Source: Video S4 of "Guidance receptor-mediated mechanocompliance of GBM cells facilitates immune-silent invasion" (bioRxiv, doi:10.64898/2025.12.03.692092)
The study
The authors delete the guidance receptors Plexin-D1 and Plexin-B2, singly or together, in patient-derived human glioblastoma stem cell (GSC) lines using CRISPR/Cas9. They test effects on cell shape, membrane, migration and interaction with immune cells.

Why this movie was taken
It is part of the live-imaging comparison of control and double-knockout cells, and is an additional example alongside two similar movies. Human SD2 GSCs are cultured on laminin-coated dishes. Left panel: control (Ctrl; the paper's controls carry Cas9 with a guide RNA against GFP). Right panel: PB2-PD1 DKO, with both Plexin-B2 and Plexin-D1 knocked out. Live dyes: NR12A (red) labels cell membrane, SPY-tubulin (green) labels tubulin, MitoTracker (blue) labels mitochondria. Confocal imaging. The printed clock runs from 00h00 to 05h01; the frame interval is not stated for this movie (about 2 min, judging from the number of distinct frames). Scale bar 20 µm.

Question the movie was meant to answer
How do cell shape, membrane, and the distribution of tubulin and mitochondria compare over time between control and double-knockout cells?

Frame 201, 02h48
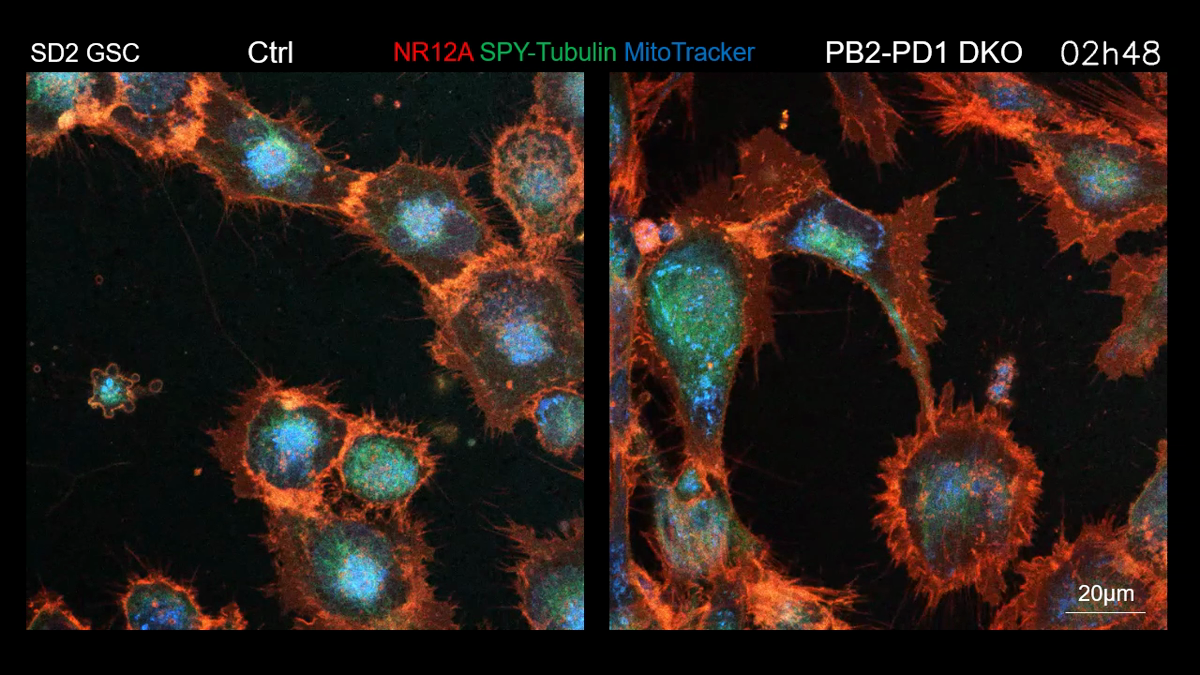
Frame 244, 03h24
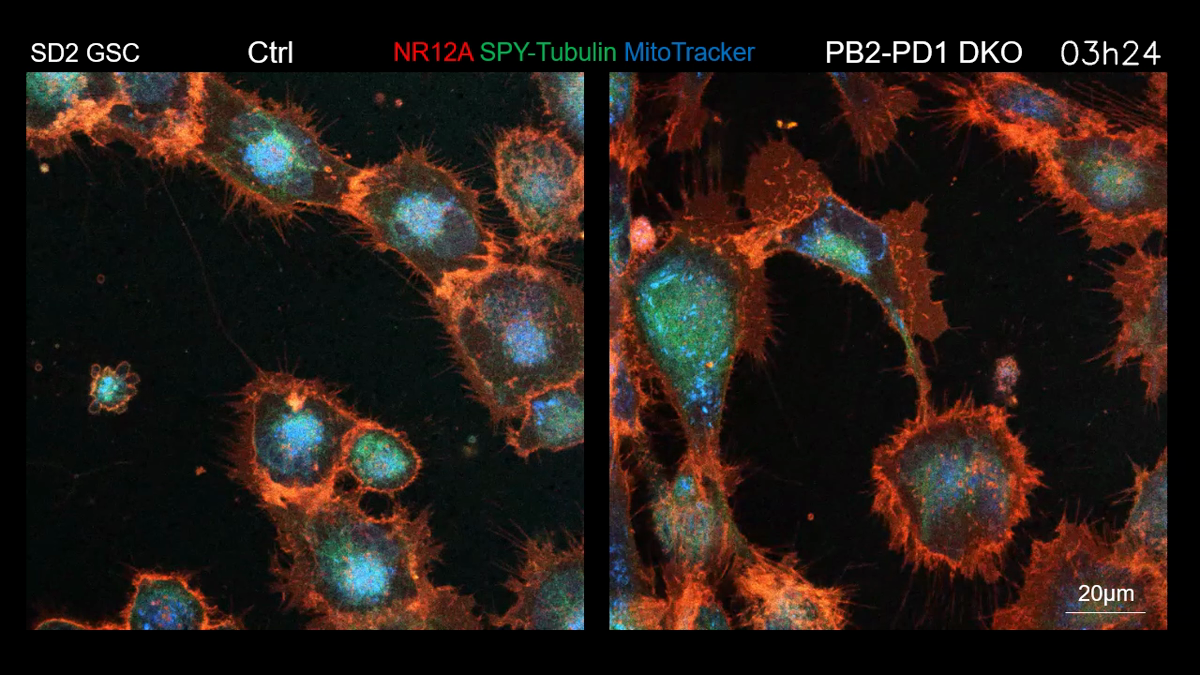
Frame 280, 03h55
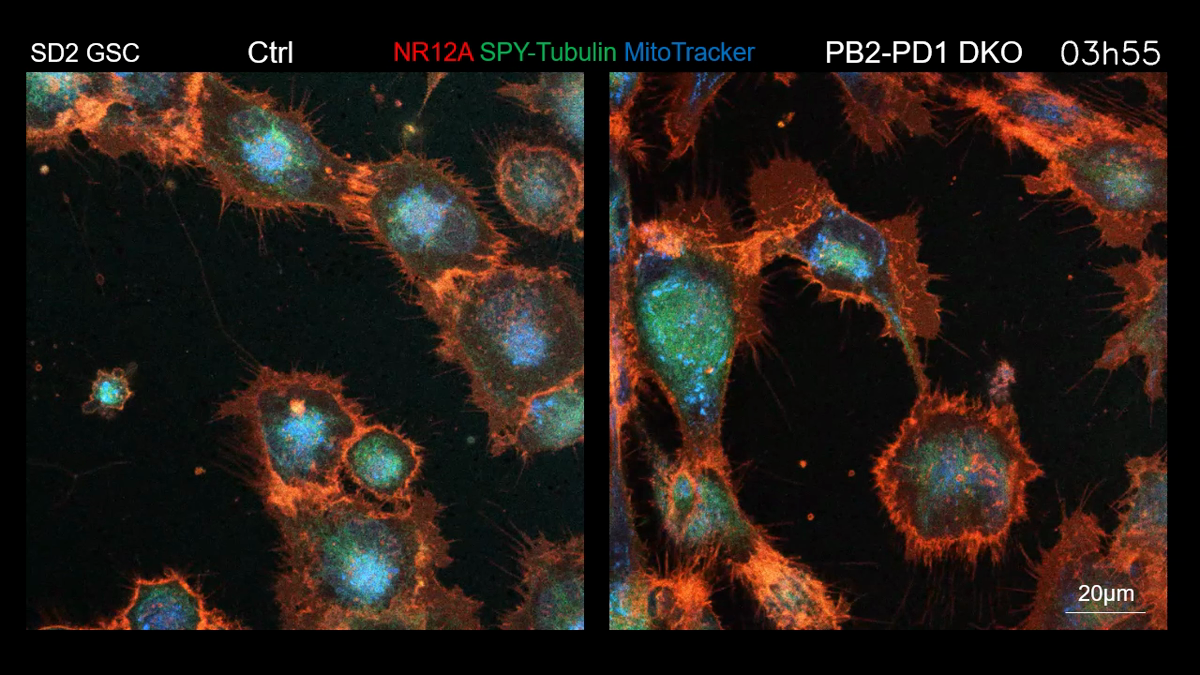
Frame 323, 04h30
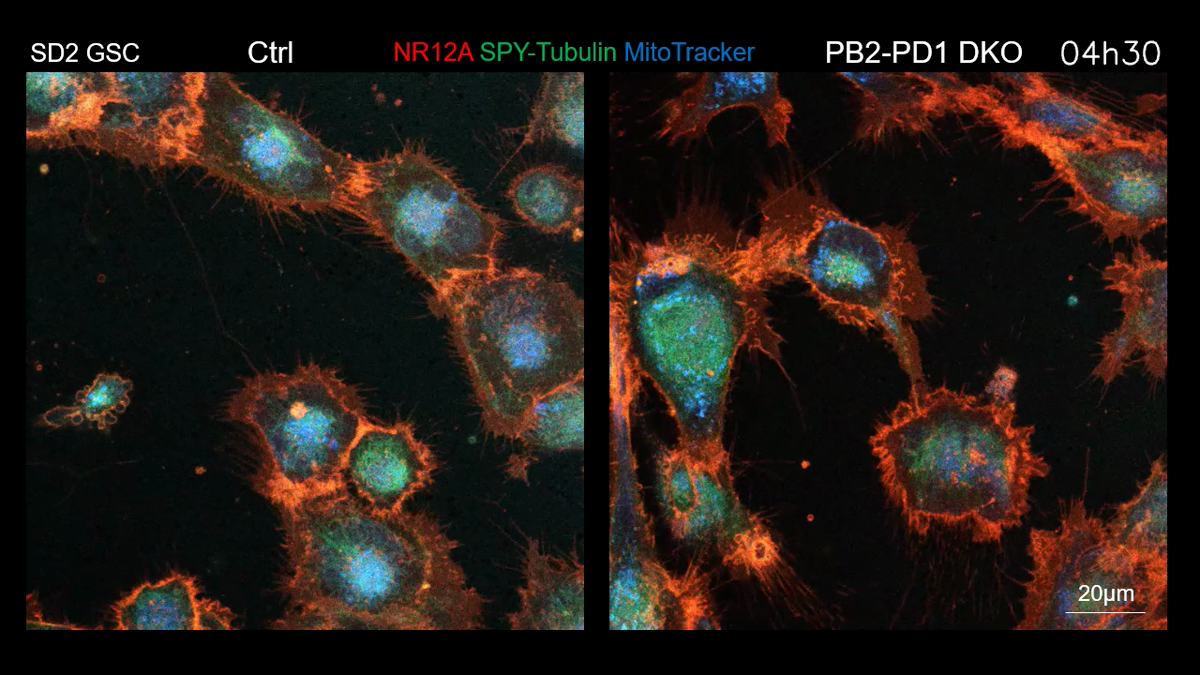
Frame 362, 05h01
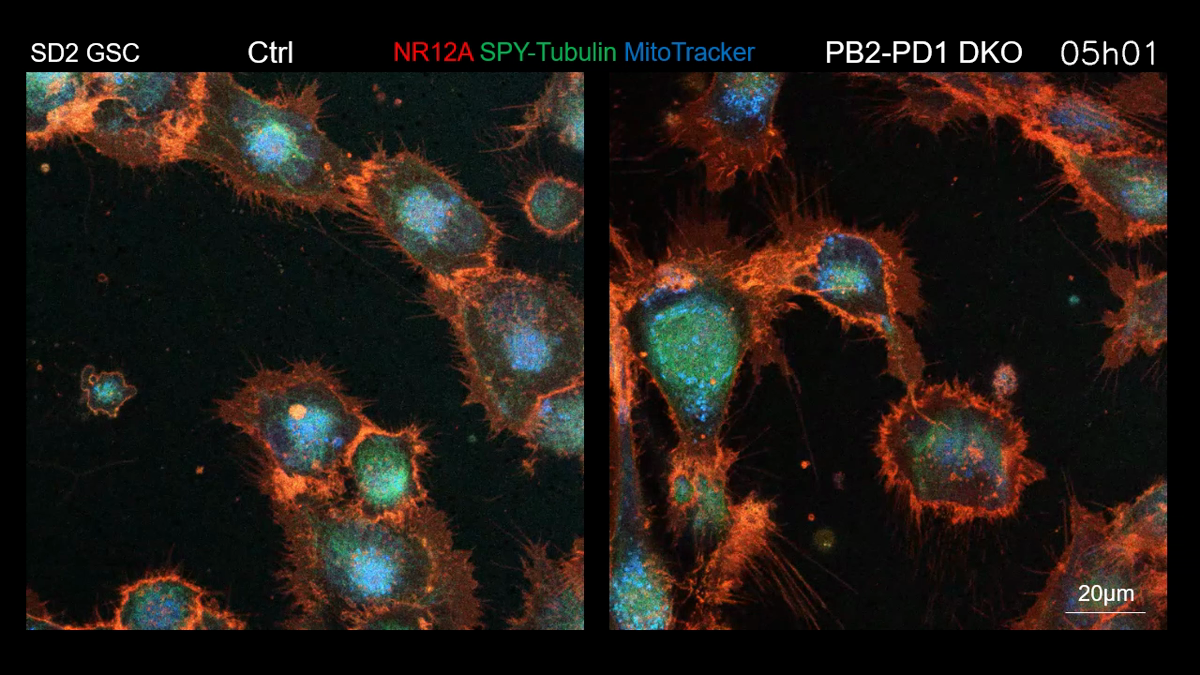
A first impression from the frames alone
A condensed body spreads onto the teardrop cell and a dark, mitochondria-edged cap appears beneath it. Seen: a two-cavity body condenses by about 01h16 into an NR12A-rich ball and a small dark sphere. The sphere is visible until about 03h09 and gone by about 03h24. From about 03h28 to 03h44 the ball flattens into a speckled mass over the cell's end, and a dark zone edged by mitochondria appears under it and persists to the end. The mitochondria at that edge lack the tubulin overlap of those in the cell body, and the zone keeps a sharp boundary. Inference: the contents do not visibly mix, which weakens free cytoplasmic fusion. Engulfment, a compartment pressed into the host, a corpse draped over it or a re-spreading cytoplast remain possible. A compact corpse-like body becoming broad and flat after two hours is unusual.

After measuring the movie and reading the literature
Shrunken cell flattens onto a neighbouring tumour cell
In one event, a small shrunken tumour cell or cell remnant that had been a tight ball for about two hours spread over the end of a larger neighbour within about 10 to 20 minutes, while a bluish, tubulin-poor, mitochondria-edged pocket appeared beneath it; one optical plane cannot tell whether it is re-spreading, collapsing or being engulfed.

The tests that would settle ownership of the new pocket, a z-stack, a DNA dye and a death reporter, cannot be run on this single-plane movie, and there is one event.

In the knockout panel a small body lies at the blunt end of a large teardrop-shaped cell. At 00h00 it has dark cavities edged by mitochondria and a membrane-rich vesicular mass; by about 01h10 it is a bright ball beside a dark sphere. It stays compact for two hours. The sphere becomes a small bright bead at 03h19 and is gone at 03h24.

What follows is real. The file holds 60 distinct images 5.1 minutes apart. The ball grows from 39 µm2 at 03h24 to 52 µm2 by 03h34, peaks at 70 µm2 at 04h15, and is back to 39 µm2 by 05h01. A bluish cap appears below it, from under 1 to 29 µm2 within 10 minutes, and persists while thinning. Blue minus green there rises from -4 to +13 while the same cell's other rim stays negative. Reference cells show no focus jump. Two corrections to the first reader: the cap is bluer rather than much darker than the rim, and the spread partly reverses.

Whose is the cap? Its colour resembles the body's earlier dark sphere more than the teardrop's rim, and cap plus mass repeat the starting layout. At onset the blue excess is nearly flat across the cap; later it is graded toward the mitochondrial fringe, so haze contributes. This mildly favours the small body flattening with its own compartment (about 0.4). Against it, the red ridge that separated teardrop and ball disappears, and no line divides cap from dome, as expected if the teardrop's own cytoplasm moves up, for example in early engulfment (about 0.32). The teardrop's displaced nucleus is less likely. Free fusion is unlikely, but the argument that these mitochondria lack tubulin is weak, since the teardrop's tail has the same kind.

Neither Video S3 nor S5 shows it (0 of 2); two shrinking bodies in S5 stayed round. No knockout effect can be claimed.

Fig. S7f prints an early still of this field with the body unmarked; the passages read do not mention it, and Fig. 7 concerns microglia. Overtopping of neighbours by tumour cells is published. This is an ambiguous single example of a known kind.

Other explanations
1. The teardrop's own organelle-poor cortex or phagocytic cup advances (early engulfment by a tumour cell), about 0.32. For: red ridge lost and cap continuous with dome; distance from mitochondrial arc to ball edge 6.0 to 10.0 µm between 03h18 and 03h39 as the gap fills; mass shrinks and dims late. Against: cap turns blue while the other rim does not; no enclosing membrane; not complete by 05h01.

2. Teardrop's own nucleus shifted or entering the plane, about 0.13. For: neighbours' nuclei are also tubulin-poor and mitochondria-edged with positive blue minus green. Against: flat lens 8-11 x 3-6 µm, appears within about 10 min without a focus jump.

3. Passive sagging or slipping of a corpse onto the cell: not separable from the leading reading, which does not claim life.

4. Cell fusion, about 0.05. For: no red line. Against: colour boundary persists for about 90 min.

5. Focus or file artefact, about 0.1. Against: stable references and gradual change over several images. A local height change of the body or cell end remains possible.

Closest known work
Nearest opened: PMC9632905 (passages): senescent breast cancer cells engulf neighbours, mainly by sheet-like overtopping over hours. Same: live imaging of one tumour cell covering another. Differs: drug-induced senescence, engulfment completed and tracked with membrane and actin reporters. What is left as new: only a single, unresolved glioblastoma example with the mitochondria-edged pocket.

PMC10907354 (opened, passages): entosis, crescent host nucleus and large vacuole. Same: a crescent-like zone beside a body. Differs: no vacuole or internal cell seen.

PMC6695441, PMC7864402 (abstract openings only): non-professional uptake of dead cells. Same: possible uptake of a dead neighbour. Differs: uptake was shown there, not here.

PMC5655817, PMC6170572 (abstract openings only): anastasis. Same: possible recovery from a shrunken state. Differs: no death marker here.

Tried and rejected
Global focus jump: not supported. Missing tubulin overlap as proof of foreign mitochondria: rejected, the teardrop's own tail mitochondria are also blue on a tubulin-poor ground. Blue haze as the whole explanation of cap colour: not at onset, partly later. Automated sphere search locked onto the teardrop's rim and was discarded; the seeded version failed at frame 26 and is unreliable after 02h12, when neighbouring bright mass contaminates it. A check's ball-edge values before 03h14 are partly confused by the membrane line and gap; the 6.0 µm starting value carries that uncertainty. The dome fit failed at frame 1, so only frames from 01h42 were used.

